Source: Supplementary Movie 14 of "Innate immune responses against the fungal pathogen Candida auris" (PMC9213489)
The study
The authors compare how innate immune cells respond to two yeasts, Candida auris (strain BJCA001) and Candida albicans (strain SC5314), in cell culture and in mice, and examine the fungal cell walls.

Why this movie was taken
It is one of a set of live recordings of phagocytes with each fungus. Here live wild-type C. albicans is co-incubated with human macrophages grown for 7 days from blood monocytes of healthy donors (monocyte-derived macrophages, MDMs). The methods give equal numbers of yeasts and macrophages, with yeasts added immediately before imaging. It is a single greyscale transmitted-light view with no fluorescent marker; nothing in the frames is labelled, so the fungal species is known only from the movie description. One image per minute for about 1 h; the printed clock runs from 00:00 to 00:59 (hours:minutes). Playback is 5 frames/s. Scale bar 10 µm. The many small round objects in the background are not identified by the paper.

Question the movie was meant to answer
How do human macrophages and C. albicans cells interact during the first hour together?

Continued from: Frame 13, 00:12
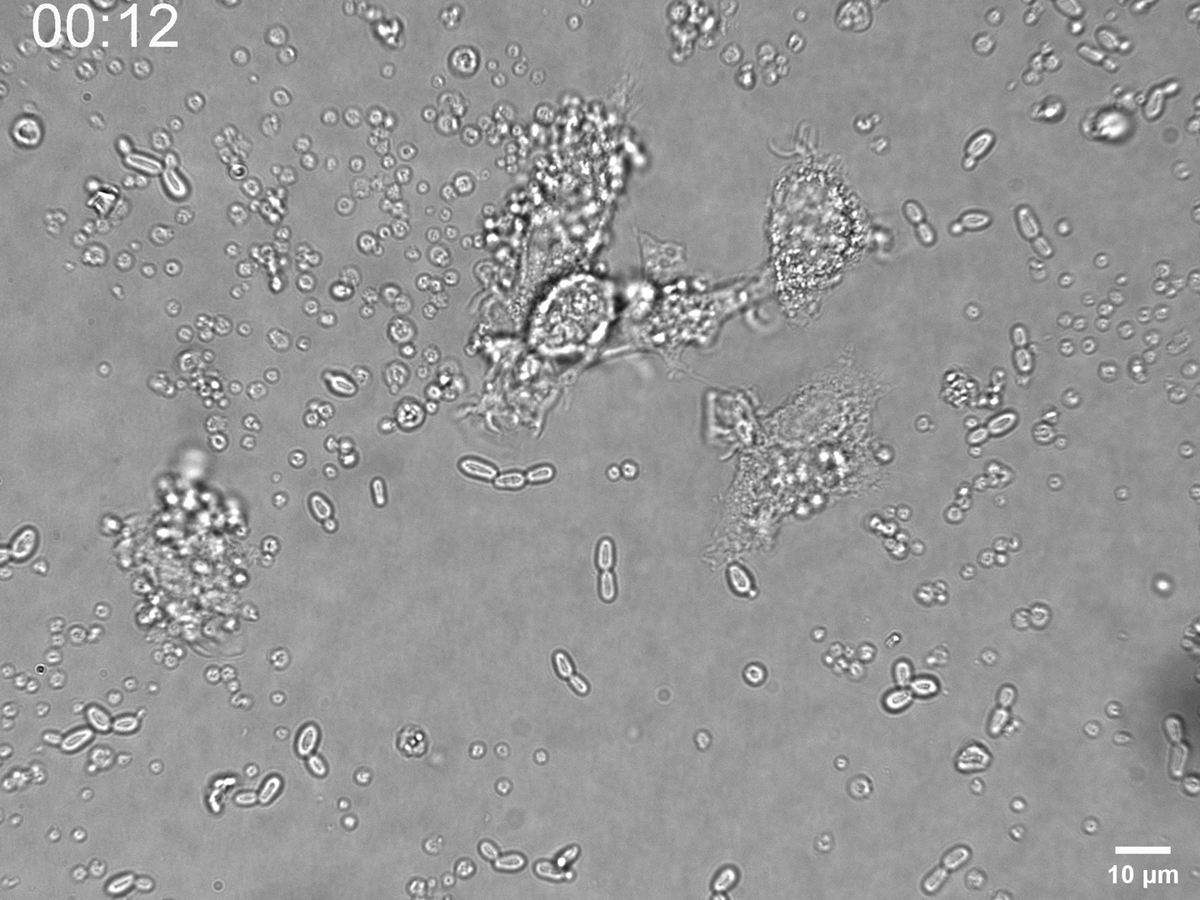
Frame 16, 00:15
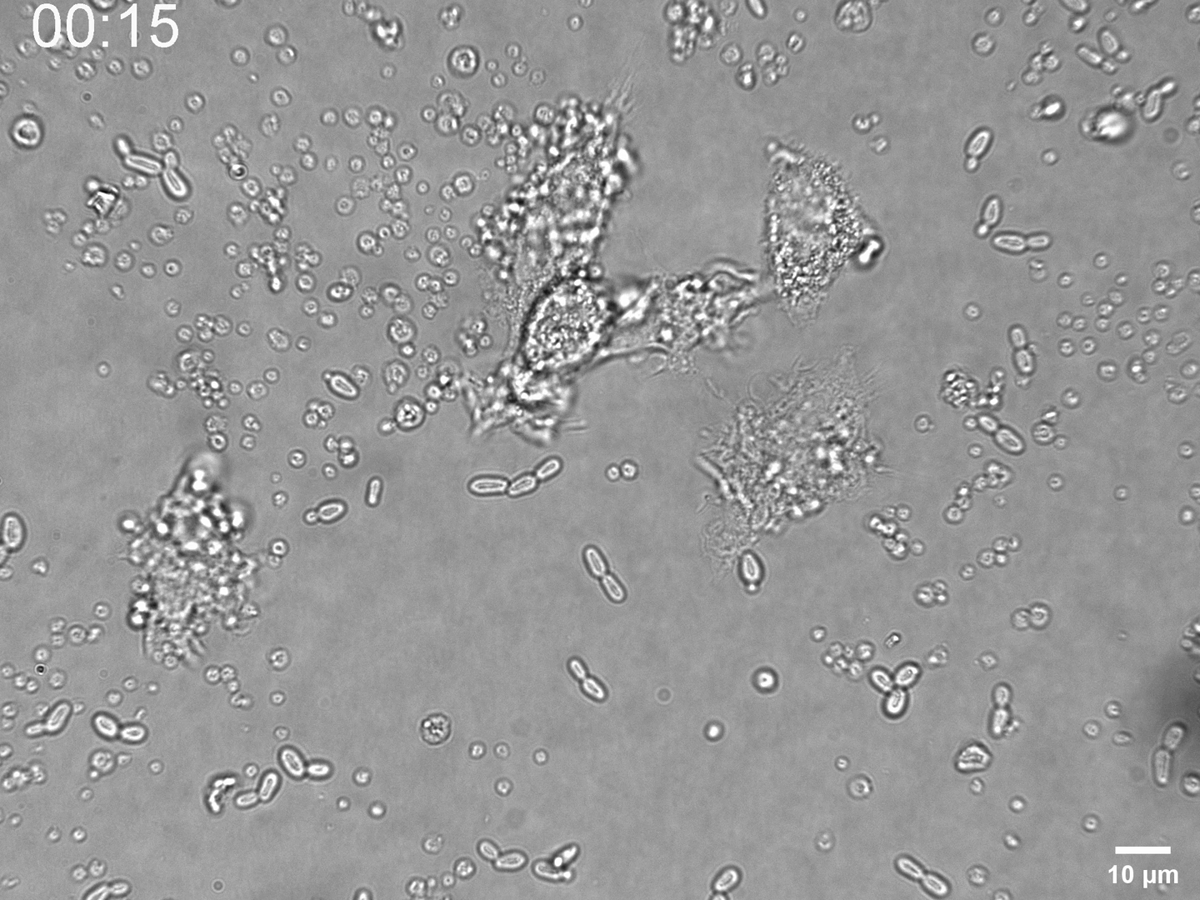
The macrophage linked to the central group now makes its own capture attempt, so yeast handling is no longer limited to the spread cell. A yeast pair that lay several micrometres from a small protrusion on its flank is touching it end-on by 00:13 and still held at 00:14. By 00:15 the pair has swung side-on against the cell edge and become a bright, dark-edged dumbbell, probably lifted above the focal plane. A tethering protrusion has probably reeled it in, though drift could have made the first contact, and no enclosing cup is visible.

The spread macrophage's pocket shrinks at 00:13 and merges into the cell margin by 00:14. A smooth oval about 5 µm long then lies just inside the margin at that spot, probably the captured yeast. This favours uptake, with actin disassembling after the cup closes. A second oval near where the tip pair vanished suggests that pair was taken in as well. The newer yeast at the tip stays in contact beside a rounded, frilled sheet.

The central group's base throws out a large, straight-edged ruffle at 00:14, and one end of the three-cell chain swings up to meet or nearly meet it. The ruffle largely collapses by 00:15 and the chain swings away, so this encounter did not hold. No hypha is evident.

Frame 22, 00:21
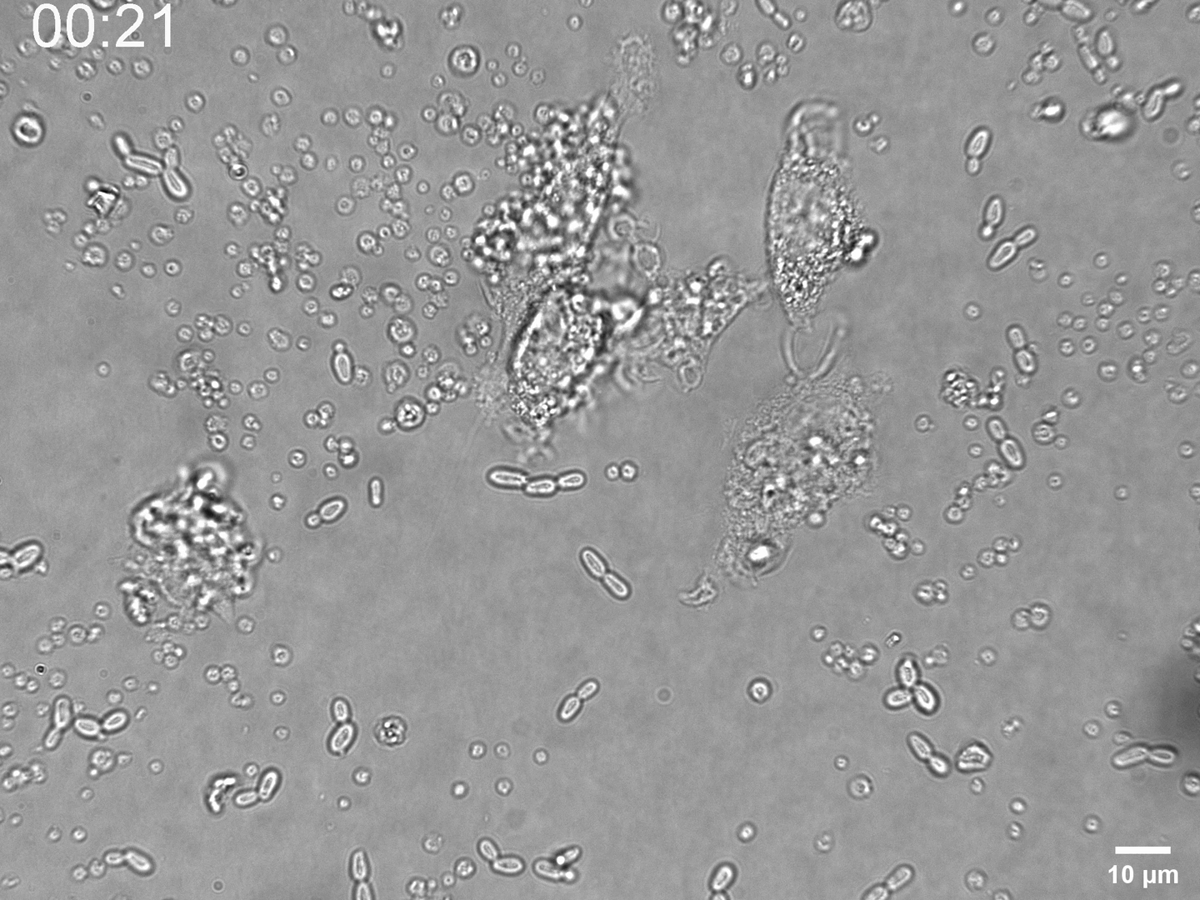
The spread macrophage appears to internalise the yeast at its tip. The yeast foreshortens from 00:16, stands end-on as a bright, dark-edged body by 00:18-00:19, and the cell margin then advances past it. By 00:21 it lies within a rounded rim inside the cell's tapered end, with a small curled process beyond. This fits a phagosome formed in about five minutes, though the image cannot prove it is sealed. The oval left at the earlier pocket site remains outlined deeper in the cell.

Uptake is not automatic after contact. At 00:17-00:18 the linked macrophage throws long folds and then a hooked sheet about 9 µm long beside its pair, which turns end-on. By 00:20 the sheet has withdrawn and the pair is still outside, so this looks like a failed cup. The cell then narrows and pushes curved protrusions from both ends, one reaching toward the spread cell. The central group extends a curved process that meets or nearly meets the three-cell chain at 00:19-00:20, then withdraws, leaving the chain in place. Weak adhesion or the chain's length may have prevented capture.

The compact macrophage rounds up slightly without a clear yeast contact. No hypha is evident.

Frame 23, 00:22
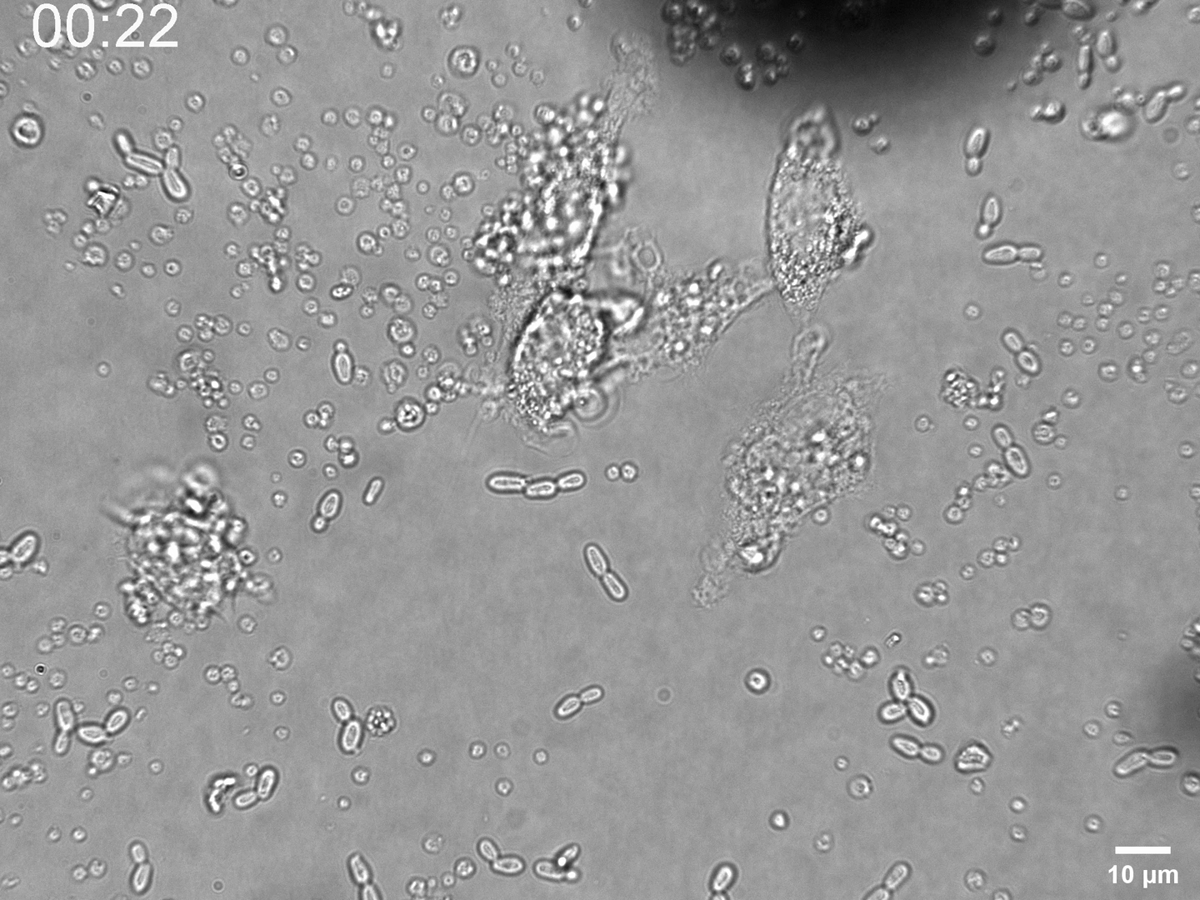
The linked macrophage is still holding its yeast pair without swallowing it. The pair, a two-lobed bright body a minute ago, now reads as one continuous rod lying along the cell margin beside dark granules. It has probably rolled again on a flexible attachment, and lying lengthwise may slow wrapping, though that is a guess. The broad sheet at this cell's far end has contracted into a narrow, thick fold, as expected when actin support is lost.

The curved protrusion between this cell and the spread macrophage has narrowed within a minute to a loop about 8 µm long. Its stem now joins the spread cell, so my earlier assignment to the linked macrophage is uncertain.

The spread macrophage retains the bright body in its tapered end, where the rounded rim has closed in to a thick, dark edge around it, supporting uptake; the curled process beyond becomes a spiky tuft. The central group raises a rounded fold at its base, but the three-cell chain stays free. No hypha is evident.

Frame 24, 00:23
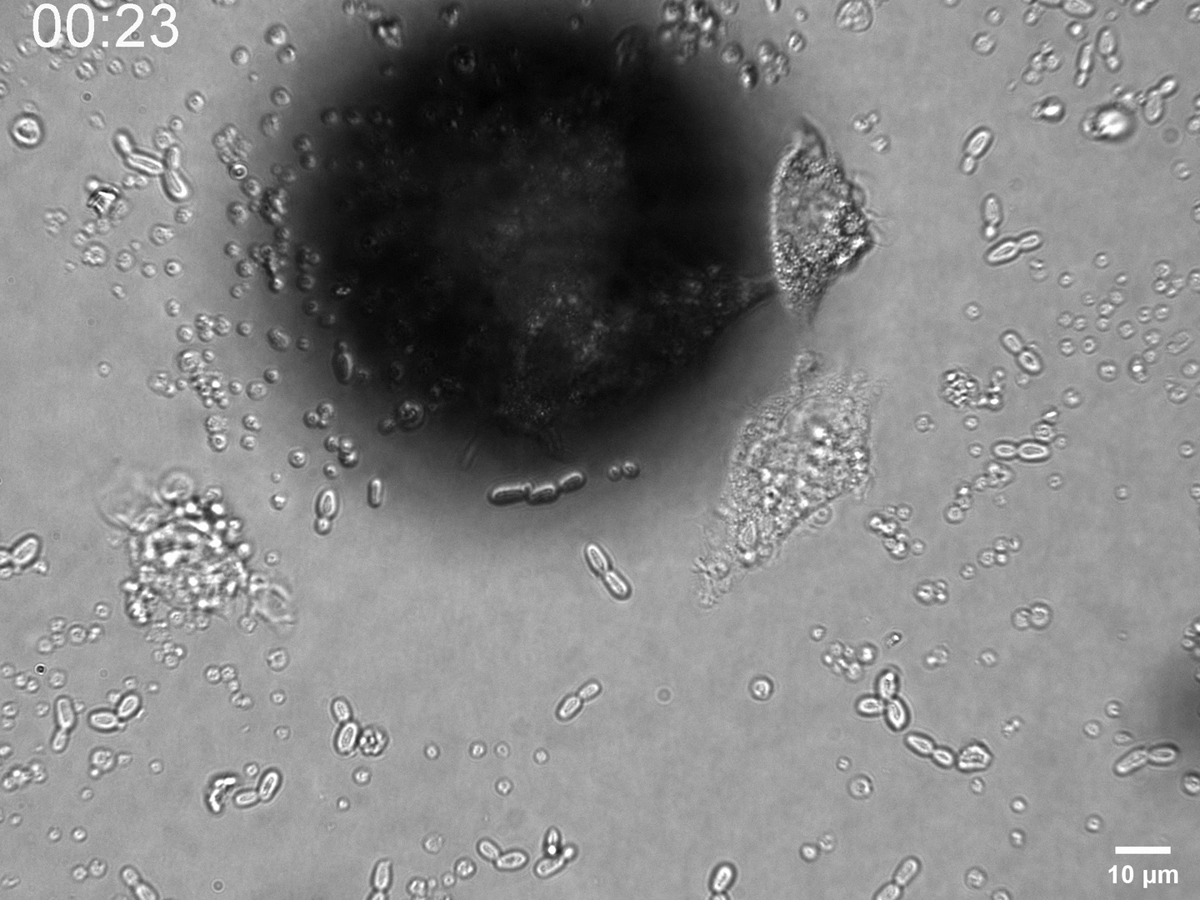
The linked macrophage is contracting around its long axis and sending out fine processes where it holds its yeast pair. The frilled, rounded end farthest from the spread cell has collapsed to a short point, while long, thin spikes fan out beside the yeasts. The pair is still traceable as a bright rod pressed along the margin, so no cup has covered it, and the deep relief around it is exaggerated by uneven shading from a drifting out-of-focus object.

The spread macrophage has pulled its loop back to a small tuft, consistent with the stem belonging to it. In its tapered end, the bright body has given way to a paler, crisply outlined oval of about yeast size, probably the swallowed yeast settling flat inside the cell. Its neighbouring bright spot could be the bud.

The compact macrophage throws out a thin, folded sheet about 10 µm wide, with no yeast clearly in it. The shading hides most of the central group, but the three-cell chain remains free. No hypha is evident.

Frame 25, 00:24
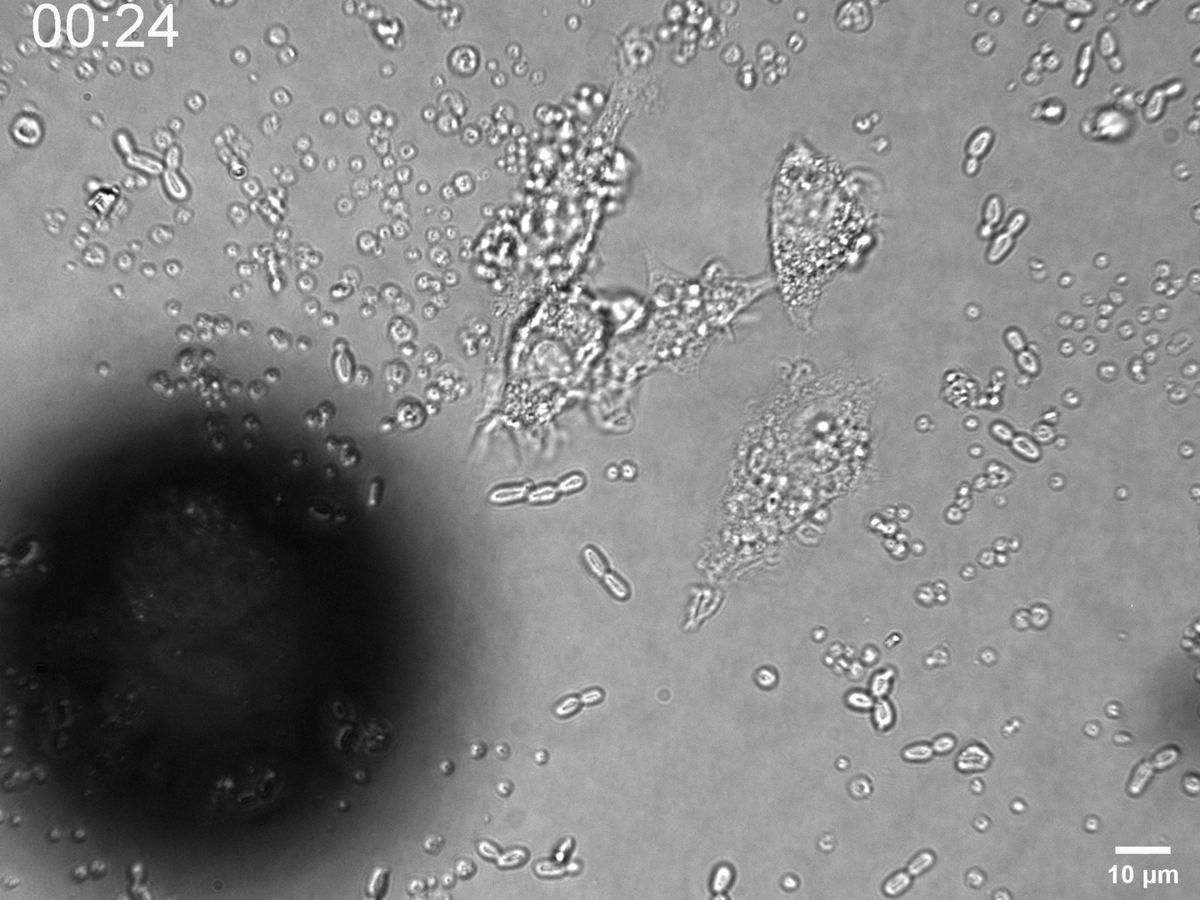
The linked macrophage is withdrawing the spikes around its held yeasts without enclosing them. Its margin shows only a short, fine fringe, and the pair remains on the flank as two bright, joined lobes lying along the edge. Some of the earlier relief came from uneven shading, which has now moved off this cell. Prolonged holding at the surface is the best reading, though partial covering of one lobe cannot be excluded.

The spread macrophage pushes its tapered end outward by about 4-5 µm into a folded process, with no yeast clearly in it. The pale oval behind it is blurred, but the separate oval left where the budded yeast was wrapped is still outlined deeper in the cell, which supports that earlier uptake.

The central group, visible again, bears fine spikes and a rounded fold at its base, yet the three-cell chain still lies a few micrometres away, almost unmoved. Proximity and active probing have not been enough for capture. Other free yeasts pivot passively, and no hypha is evident. Shading now hides the compact macrophage.

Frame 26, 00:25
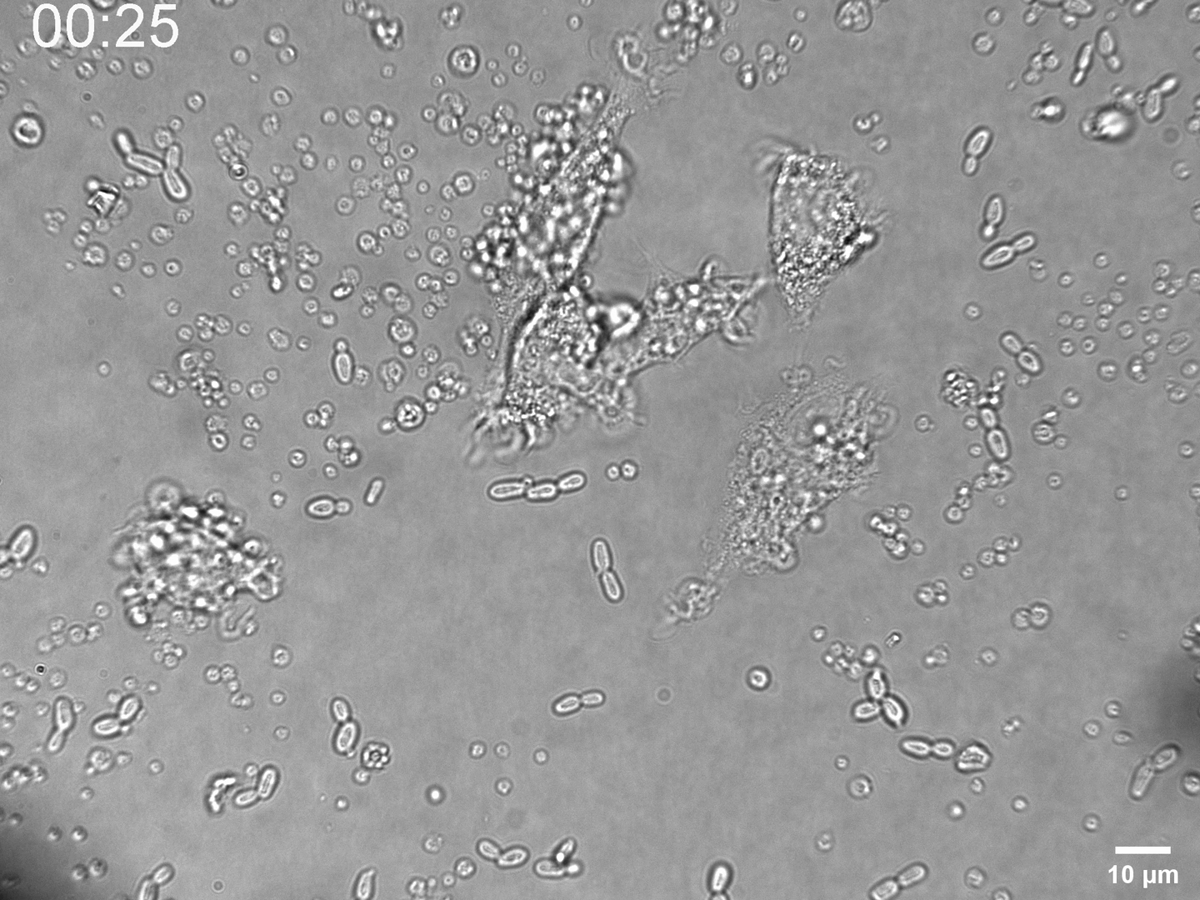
The compact macrophage, visible again now that the shading has lifted, is still probing without a clear capture. It remains rounded and studded with bright bodies, with an open, folded loop about 7 µm across on one flank and a small curled fold below. No yeast outline lies in either, and the nearest clear yeasts are several micrometres away. Many of the bright bodies match the small round bodies on the dish in size, so the cell is probably handling that material, although fluid uptake by these actin ruffles is also possible.

The spread macrophage gathers its tapered process into a frilled tuft with a faint, pointed tip, again without a yeast clearly inside. The linked macrophage sends a fine, spiky fringe from the end farthest from the spread cell. Its held pair now bends outward: one lobe projects from the flank while the other lies in or under the cell margin. Holding still outlasts uptake, but one yeast may be partly covered.

In the central group, the rounded fold at the base flattens and spikes alongside thicken into ruffles, yet the three-cell chain stays put and free. No hypha is evident.

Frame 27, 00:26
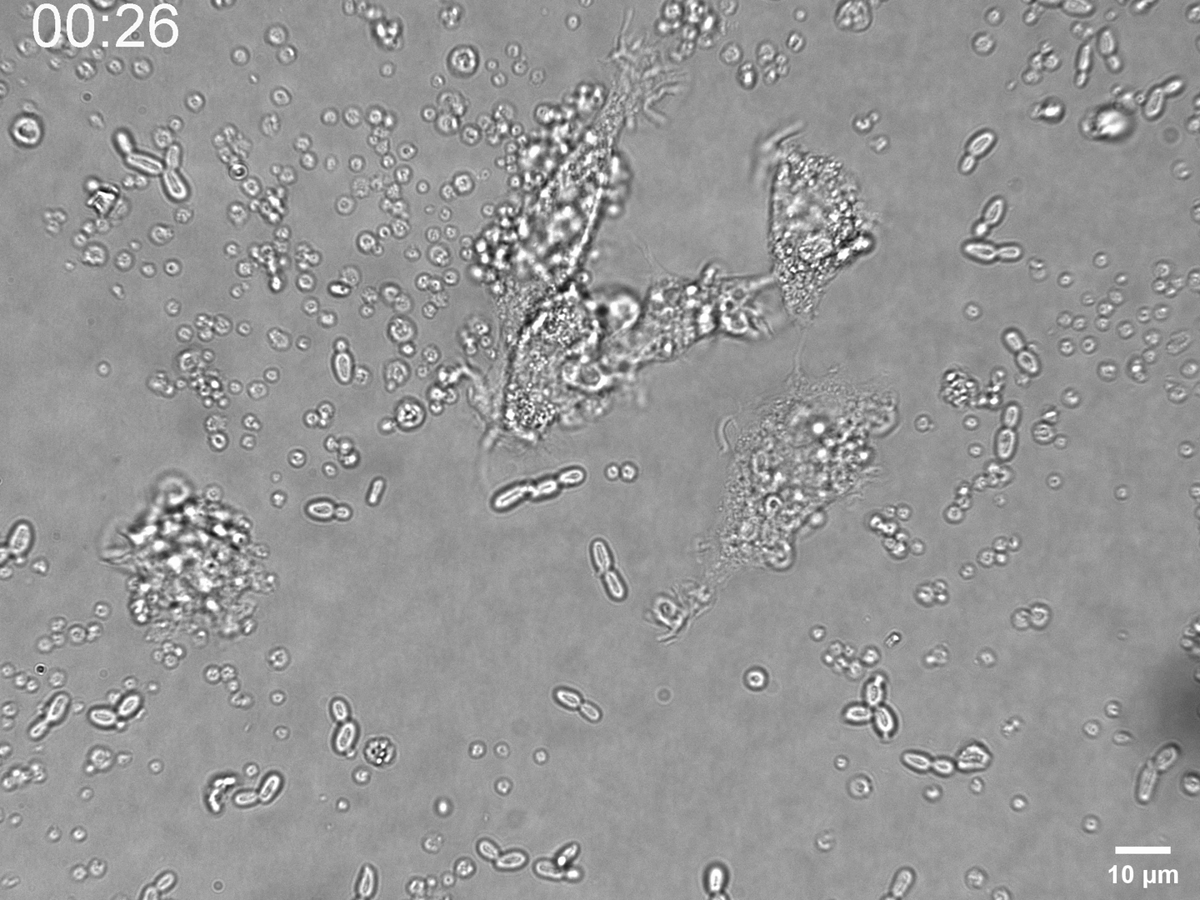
The compact macrophage is switching its probing from one side to the other, and its earlier ruffles have closed on nothing visible. The open loop and curled fold of a minute ago have collapsed, while a pointed, folded sheet now projects about 4-5 µm from the opposite flank. No yeast outline appears where the loop was, which supports a transient actin ruffle over a capture, though fluid uptake remains possible.

The central group redistributes its activity too. The thick spikes at its base give way to a faint, thin veil, and a slender process arches out toward the nearer end of the three-cell chain, which has tilted by several micrometres at that end. Contact is not clear, so passive turning could explain the tilt. The arm toward the linked macrophage thickens into folds. A ring-like outline in the group's lower part could be a vacuole or a curled fold; no yeast was seen entering there.

The linked macrophage keeps its yeast pair on its flank, so holding still outlasts uptake. The spread macrophage's tuft opens into a spiky curl without a clear yeast inside. No hypha is evident.

